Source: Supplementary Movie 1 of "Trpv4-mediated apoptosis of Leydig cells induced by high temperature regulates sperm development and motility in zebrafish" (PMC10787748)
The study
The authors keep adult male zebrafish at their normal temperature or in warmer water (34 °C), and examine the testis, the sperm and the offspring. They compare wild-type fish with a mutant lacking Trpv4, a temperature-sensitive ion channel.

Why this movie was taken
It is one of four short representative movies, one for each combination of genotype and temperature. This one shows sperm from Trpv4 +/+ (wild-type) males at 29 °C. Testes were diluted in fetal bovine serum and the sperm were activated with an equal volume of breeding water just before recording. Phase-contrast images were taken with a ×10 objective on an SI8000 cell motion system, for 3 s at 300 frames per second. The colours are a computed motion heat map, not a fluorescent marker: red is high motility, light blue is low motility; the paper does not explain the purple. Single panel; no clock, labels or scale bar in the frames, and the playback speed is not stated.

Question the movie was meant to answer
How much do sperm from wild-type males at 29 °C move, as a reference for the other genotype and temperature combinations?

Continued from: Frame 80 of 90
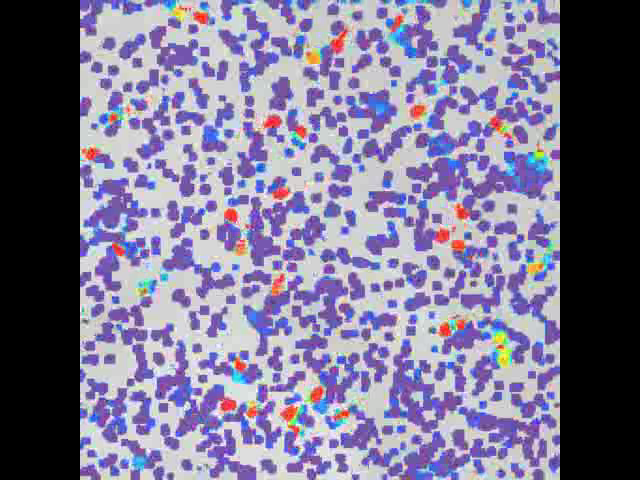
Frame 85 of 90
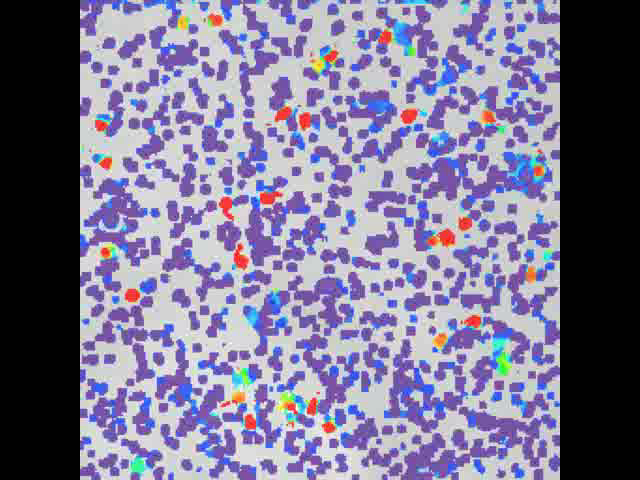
The free sperm keep up their propulsion, most advancing about one mapped cell width, and crowding again changes their scores more than their travel. The left-hand sperm that had fallen to a low score returns to the top while still advancing, so its dip was brief and a weakening flagellum is now less likely. The sperm that swam onto the large aggregate moves about a cell width deeper and regains a high score.

Near the centre, another sperm swims down into a low-scoring clump: its own signal shrinks and disappears as the clump's rises slightly. It has probably gone under or among attached cells and is stirring them, though it could have stalled.

The head-on pair in the lower right separates further, while two sperm near the top converge until their signals touch. The slow pair loses score but its leading member still advances about half a cell width. In the lower centre the gathered swimmers keep moving on their separate headings. Near the lower left corner, one low-scoring object gains score without travelling; a weakly beating or nudged cell fits, but this is not yet recruitment.

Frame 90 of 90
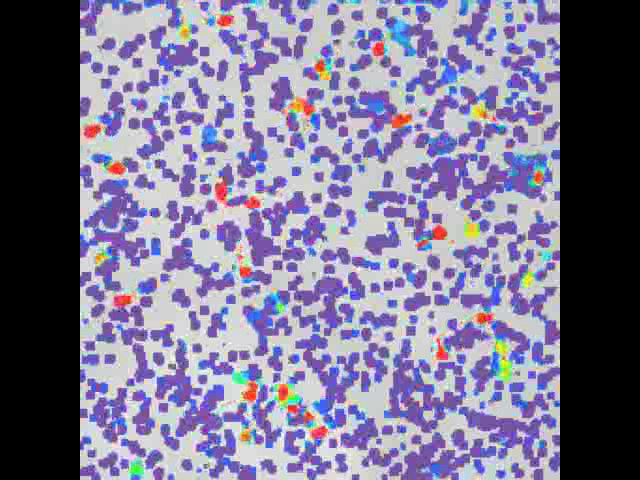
The free sperm are still propelling themselves at the end, most advancing about one mapped cell width on scattered headings, and their typical pace matches that of the first half second, so the group shows no fading. The sperm that vanished into the clump near the centre was probably slipping through: an intermediate signal reappears on the clump's lower side. The visitor on the large aggregate keeps a high-scoring core but moves only about half a width, perhaps slowed by drag.

The slow pair swings upward in score and then settles at intermediate values, while both members move on by at least half a cell width in the direction they have held throughout. It has kept its order and spacing all along, so it is a slow-swimming unit, not a trapped one. The object near the lower left corner stays active almost in place, so recruitment is still not shown. In the upper centre, two pairs end with merged signals and open outcomes.

As a reference, these wild-type males give a small, persistently swimming minority among a mostly still cell mixture. If the movie spans 3 s, that is too short to reveal endurance, and this sample alone cannot show Trpv4's role.

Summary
Zebrafish sperm swim when dynein motors bend the flagellum, and in other work dilution into fresh water starts this beat. Assuming the 90 frames cover the full 3 s, a minority of sperm are already active at 0 s and swim independently on scattered, mostly straight headings. They typically cover about three mapped cell widths by frame 14 (0.4 s) and keep that pace to the end, while the large aggregate and most cells stay put, excluding bulk flow. Sperm pass obstacles and each other: one crosses the aggregate between frames 36 and 58 (1.2–1.9 s), and most encounters end in separation. One quiet cell near the centre of the lower half becomes a swimmer by frame 46 (1.5 s). In the lower part, one full-pace swimmer slows and has almost stopped by about frame 40 (1.3 s).

The pair below the aggregate travels about ten cell widths in one direction, more slowly than free sperm but persistently, in file and with constant spacing. Flagellar bending is never clearly resolved.

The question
The movie answers partly. Most active wild-type sperm at 29 °C swim vigorously and progressively, and their typical pace is the same in the first and last parts of the recording. Active signals rise from about 20 at the start to roughly 25 to 30 at the end, among hundreds of quiet objects. That is a visual reference only. It is not a percentage of motile sperm, because immature and somatic cells probably share the denominator. Without a scale bar or stated playback speed, absolute velocity is unavailable, and 3 s cannot test endurance, since zebrafish sperm in water swim fast for 10 to 20 s and mostly stop by 60 to 90 s (PMC8229466). One field, without the other three conditions, cannot show an effect of temperature or Trpv4.

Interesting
1. The slow pair moves together at a little under half the typical free pace (frames 1–90), with middling scores, and two single middling scorers near the right side are also slow. Across cells, a higher score loosely goes with faster travel. The pair could be two stuck sperm, a sperm towing another cell, or an incompletely separated pair from spermatogenesis. I am sure of the movement, unsure of the cause. High-magnification imaging with membrane and DNA stains would distinguish these.

2. Sperm keep moving through clumps and encounters while their scores dip and recover (frames 36–58, 72–90). The drive probably persists, with overlap or drag lowering the score; passing at different depths is likely but unproven. Three-dimensional tracking with a labelled flagellum, in shallow and deep chambers, would test this.

3. Most paths are nearly straight, though one sperm near the middle curves steadily through more than a right angle by frame 70. In fresh water, zebrafish sperm first swim in tight circles and straighten later (PMC8229466), and raised Ca²⁺ makes their beat asymmetric (PMC11178939). Straight paths may mean that the first seconds had passed, or that half-strength serum softened the osmotic drop. Recording from the moment of water addition, with a Ca²⁺ reporter, would tell.

4. Active signals increase by about a third to a half, although only one quiet cell clearly becomes a swimmer. Arrivals at the edges outnumber departures in tracking, so net entry may explain most of it. Confidence is moderate because counts depend on merging and the map's threshold. Tracking individual cells in a wider field, with a viability dye, would separate late activation from arrival.

